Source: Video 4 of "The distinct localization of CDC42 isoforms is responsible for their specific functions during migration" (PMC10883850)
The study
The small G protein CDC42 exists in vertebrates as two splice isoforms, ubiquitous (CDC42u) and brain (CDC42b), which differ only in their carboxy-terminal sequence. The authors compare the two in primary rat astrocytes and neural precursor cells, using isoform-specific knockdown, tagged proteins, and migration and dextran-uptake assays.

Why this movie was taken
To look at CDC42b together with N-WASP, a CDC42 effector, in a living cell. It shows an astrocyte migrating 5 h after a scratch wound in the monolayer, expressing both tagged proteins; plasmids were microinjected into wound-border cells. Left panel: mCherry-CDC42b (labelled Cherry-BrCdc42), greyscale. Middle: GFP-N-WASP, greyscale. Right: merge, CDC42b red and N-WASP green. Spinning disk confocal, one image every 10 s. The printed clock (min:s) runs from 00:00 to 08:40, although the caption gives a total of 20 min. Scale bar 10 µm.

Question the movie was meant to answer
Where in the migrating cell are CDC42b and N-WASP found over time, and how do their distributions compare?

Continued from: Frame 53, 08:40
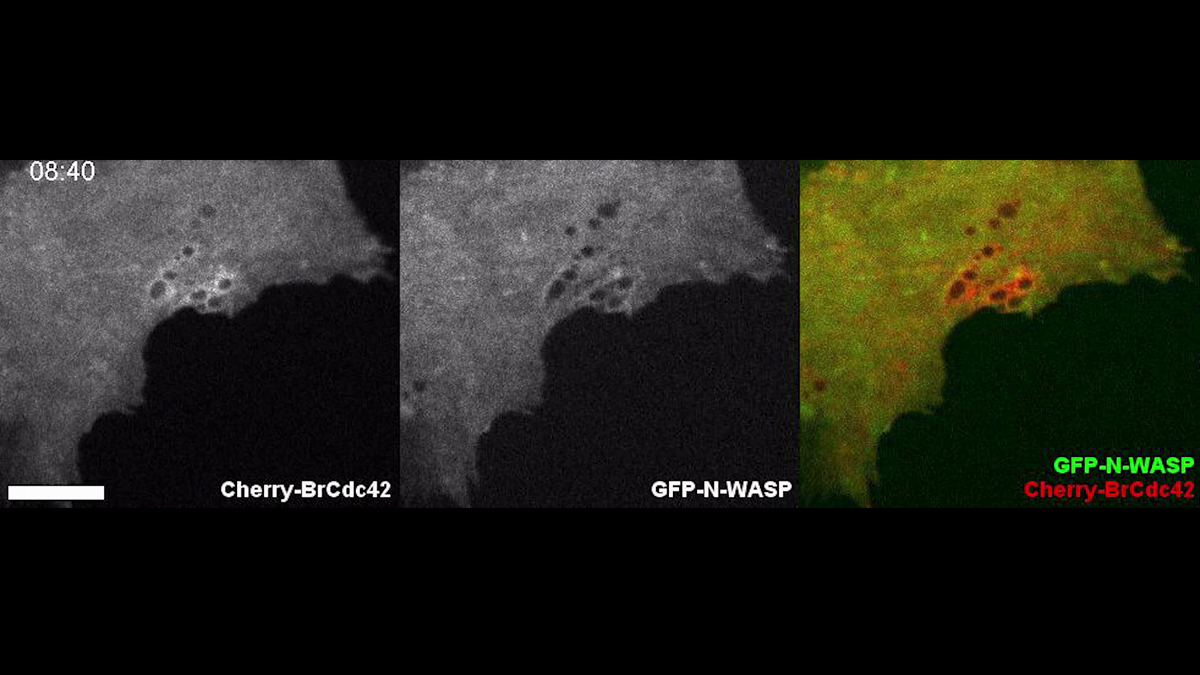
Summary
This astrocyte maintains an active membrane site behind one stretch of its wound edge, probably for macropinocytosis. CDC42, when GTP-bound, can release N-WASP from autoinhibition, letting it drive Arp2/3 actin assembly to shape or move membrane. CDC42b stays on the cluster of compartments from 00:00 to 08:40, while N-WASP comes and goes. N-WASP marks a small ring at the edge at 00:20–00:50, then coats a second compartment, already outlined by CDC42b, from about 01:10 to 02:10 as its lumen fills in. A third compartment bulges from the edge, with CDC42b by 01:50, a weak N-WASP rim by 03:00 and strong N-WASP only from about 05:30. It elongates at 05:10–05:40, becomes fully coated by 06:00 and pinches into two lobes by 06:20. One lobe sheds N-WASP and widens by 08:00, while the other, still coated, disappears by 07:50. A deeper N-WASP focus on CDC42b-rich membrane lasts from about 04:00 to the end. The wound edge barely advances, so this membrane activity is not matched by visible protrusion. Activation state, phosphoinositides or adaptors probably set N-WASP's timing; none was imaged, nor were actin or fluid uptake.

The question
Both proteins fill the cytoplasm and concentrate around probable macropinosomes at the wound-facing margin, with no continuous band along the leading edge. CDC42b is the broader and more persistent of the two, whereas N-WASP overlaps it on subsets, both at the edge and up to about 4 µm inside, for tens of seconds to several minutes. The frames at 01:10, 04:40 and 07:00 show overlap; at 02:20 and 08:40 most compartments have CDC42b with little N-WASP. The movie answers the localisation question clearly for this cell, but only partly identifies the compartments. It cannot show that CDC42b recruits N-WASP, that uptake occurs, or that CDC42u behaves differently.

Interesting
1. CDC42b precedes N-WASP on two marginal compartments: by about a minute on the one coated at 01:10, and by one minute (weak) to four minutes (strong) on the bulging one. At another spot on the margin (01:30–01:50), N-WASP and a further rise in CDC42b come almost together. A second trigger is likely. Confidence is moderate for the order on these two, low for a general rule. Many events could be aligned in time with sensors for active CDC42 and PI(4,5)P2, followed by acute CDC42b depletion.

2. N-WASP coating goes with a change of compartment shape: one coated lumen fills in at 01:30–02:00, and another pinches at 06:10–07:00 with N-WASP in its waist, after which one half vanishes and the other sheds its coat. Actin may be squeezing or dividing the compartments, as WASp and Arp2/3 do to fused secretory vesicles in fly salivary glands (PMC4686765). Confidence is moderate for the association, low for the cause, because focus changes could mimic closure. Actin imaging in 3D, a fluid tracer and Arp2/3 inhibition would test it.

3. Coats differ with depth: edge compartments can carry both proteins, most deeper ones mainly CDC42b, and the innermost show no clear rim of either. One CDC42b-ringed compartment moved from about 1 to 3 µm behind the edge in 08:40 without gaining a lasting N-WASP coat or losing CDC42b. This could be maturation, or separate organelle types. Confidence is moderate for the pattern, low for maturation. Pulsed dextran with Rab5 and Rab7 markers, imaged in 3D, would distinguish these.

